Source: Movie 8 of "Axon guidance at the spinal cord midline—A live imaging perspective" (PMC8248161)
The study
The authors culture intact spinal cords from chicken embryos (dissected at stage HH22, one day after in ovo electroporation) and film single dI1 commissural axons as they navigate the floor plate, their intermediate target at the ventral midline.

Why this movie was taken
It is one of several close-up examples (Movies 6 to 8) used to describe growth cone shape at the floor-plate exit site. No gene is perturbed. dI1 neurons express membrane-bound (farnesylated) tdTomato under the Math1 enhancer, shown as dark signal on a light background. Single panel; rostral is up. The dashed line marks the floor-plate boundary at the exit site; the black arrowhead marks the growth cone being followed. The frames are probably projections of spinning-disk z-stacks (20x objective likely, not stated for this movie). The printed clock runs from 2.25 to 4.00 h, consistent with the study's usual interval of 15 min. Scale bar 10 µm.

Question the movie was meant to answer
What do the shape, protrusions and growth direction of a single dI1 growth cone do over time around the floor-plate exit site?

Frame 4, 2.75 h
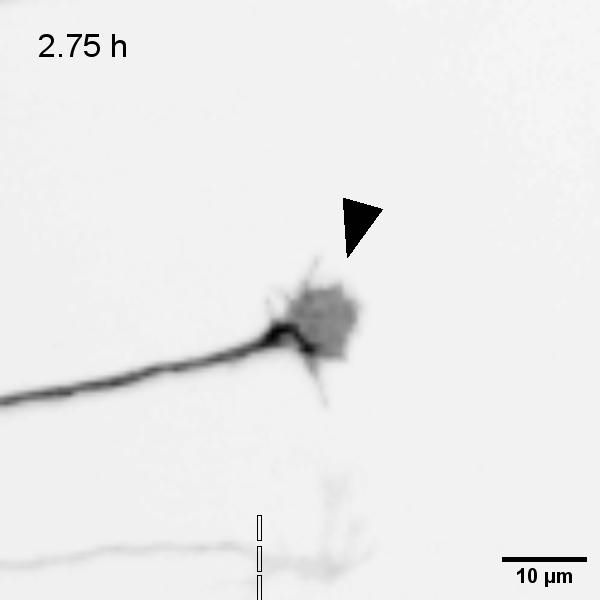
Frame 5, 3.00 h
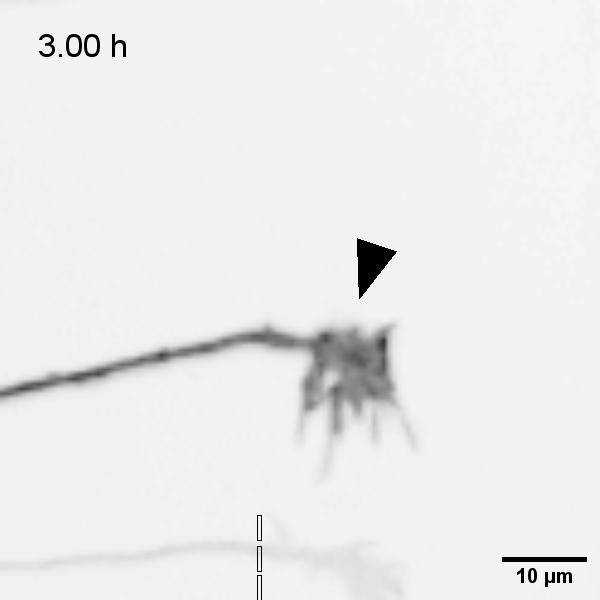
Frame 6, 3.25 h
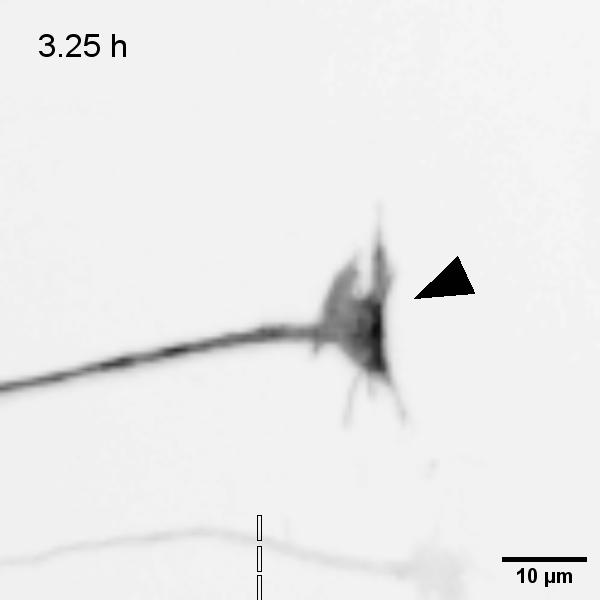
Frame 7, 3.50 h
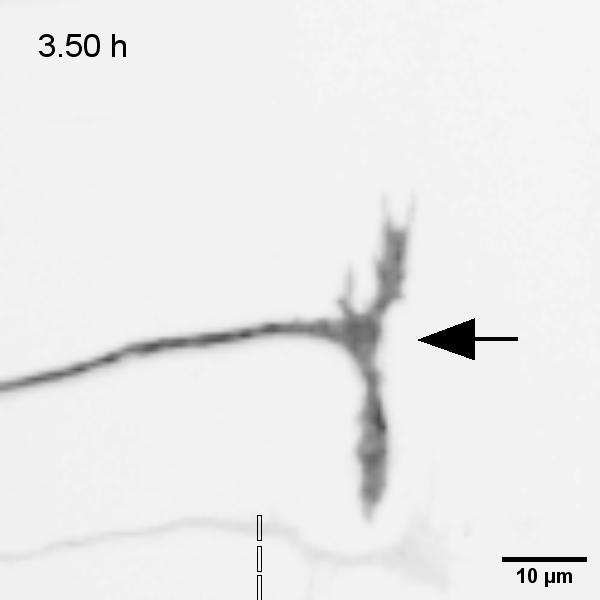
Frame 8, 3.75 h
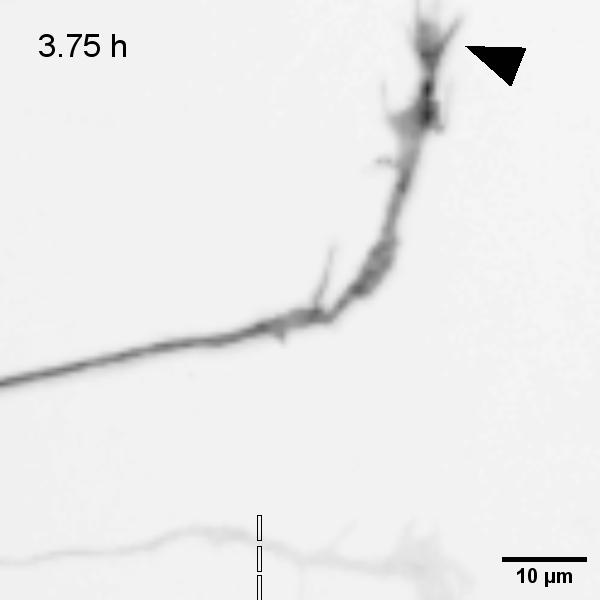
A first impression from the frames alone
Protrusions of the two axons reach into the same zone before the caudal arm is lost. Seen: at 2.75 h the neighbour sends a thin process rostrally. At 3.00 h that process is gone, and a caudal filopodium of the followed cone reaches about the level where the process had ended. At 3.50 h the caudal arm tip lies within roughly 5 µm of the neighbour's axon in projection, and by 3.75 h the whole arm has retracted. Inference: contact or near-contact between dI1 axons may help reject the caudal arm, so the choice might not depend on gradients alone. No contact is resolved, and the two axons may lie at different depths.

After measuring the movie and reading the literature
Backward arm nears neighbour, then vanishes; cause untested
A nerve fibre leaving the spinal cord midline grew a 22 µm backward arm that came within about 3-4.5 µm of a neighbour in the flat image and was gone 15 minutes later, but one comparison fibre lost its backward protrusion with no labelled neighbour behind it, so a visible neighbour is not required.

The tests that would settle cause could not be run: the files hold no z-stack for this movie, frames are 15 min apart, and nobody removed the neighbour. What follows separates what is seen from what is untested.

Seen. A dI1 growth cone leaving the floor plate splits into a rostral and a caudal arm. At 2.75 h a faint process rises from the neighbouring axon; it is gone at 3.00 h, when a caudal filopodium of the followed cone ends at the same level. At 3.50 h the caudal arm is 21.6 µm long, larger than the 16.4 µm rostral arm, and its tip is 2.8-4.5 µm from the neighbour in projection. At 3.75 h it has gone. No contact is resolved. This is one event in one movie, and the first reader described it correctly.

Untested. Whether the neighbour helped. Against the need for it: in Movie 7 the first cone withdrew a caudal extension of about 13 µm to about 2.4 µm in 15 min, with no labelled axon caudally even in the wide field, Movie 4. That is 1 clean case among 4 comparison cones, all 4 of which lost their caudal protrusion; the other 3 had a labelled axon or cone over, beside or roughly 6-11 µm from it. Growth cones also cross labelled axons (Movies 6, 9) or follow one (Movie 7) without retracting, and the neighbour does not recoil.

In favour of a contact effect: in Movie 26, 3 of 3 arms that overlapped a labelled axon were lost within about 15-45 min, two of them rostral. Overlap in projection is not contact, and a loss of rostral arms would not explain a rostral choice, but this count goes against my reading and I have lowered its probability for it. Unlabelled axons are invisible throughout.

The source paper presents Movie 8 as its example of splitting before the rostral turn (16 ± 8% of 305 axons), reports filopodia both ways in all cones and rostral turning in 98 ± 2%. Its figures show caudal filopodia at exit (Fig 9) and faster turning of later axons (Fig 7j); its text raises help between axons, and contact in Fzd3-deficient axons. It does not discuss this neighbour. The nearest contact study opened finds that like-type retinal axons mostly fasciculate or cross, while unlike types stall or retract.

I judge a normal split resolved by the general rostral bias about 78% likely and a contact contribution about 15%. What is left as new is a single near approach of unknown depth. Caudal-arm lifetime against 3D distance to the nearest axon, in the original stacks, would decide.

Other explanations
A. Contact or near-contact with the neighbour triggers or hastens loss: about 15%. For: gap 2.8-4.5 µm in the last frame before loss. Movie 26: a cone at 5.25 h has both arms over labelled axons, and both are gone by 5.50 h; a second, faint cone's rostral arm overlaps an axon at 5.50-5.75 h, is weak at 6.00 h and near background at 6.25 h. So 3 of 3 overlapping arms were lost, two of them rostral, which would make any effect non-directional. Against: Movie 7 first cone lost its caudal extension with no labelled axon there; that faint cone's caudal arm shortened by about 21 px (roughly 7 µm) between 5.75 and 6.00 h although 17.5-33 px (roughly 6-11 µm) from the nearest separate object. That is only a weak control, because the object is another growth cone nearby. Whole growth cones cross labelled axons (Movies 6, 9) or grow along one (Movie 7) without retracting. The neighbour does not recoil. 
B. Contact with unlabelled axons or floor-plate cells: about 5%, untestable here because only some neurons are labelled. 
C. Display, focus or splice artefact: below 2%. The arm is up to 165 grey levels dark, both axons stay in view and the clock is continuous.

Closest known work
Nearest: PMC8248161 (opened; source): same split and resolution, and a general idea of axon-axon influence. Left over: only the neighbour's nearness to the lost arm, n = 1. 
PMC5855093 (opened): Xenopus retinal axons in contact; like types mostly fasciculate or cross, unlike types stall, track or retract. Same kind of mechanism, other system; both axons here are dI1, which leans against retraction. 
PMC2278142 (opened): zebrafish nucMLF axons keep contacts, correct wrong growth without touching axons, and retract after contact on TAG-1 knockdown. Not a midline split. 
PMC3639936 (opened): chick dI1 axons from opposite sides turn independently; same-side axons not tested. 
PMC5779225 (abstract only): rodent commissural turning is random without Wnt secretion, supporting cue-driven choice.

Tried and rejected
Bridge between arm and neighbour at four thresholds: none. Recoil of the neighbour: none. Smaller arm loses: no, the larger, caudal arm was lost. Movie 26 as a contact-free control: weakened on remeasuring, since the free caudal arm had another cone roughly 6-11 µm away and the touching rostral arm was lost too. Movie 7 second cone: its caudal filopodium at 5.25 h was largely gone at 5.50 h but lay beside an axon, so it is uninformative. Wide-field parent of Movie 8: not found; Movie 4 is Movie 7's parent and Movie 2 could not be opened. No blind or systematic lifetime count.

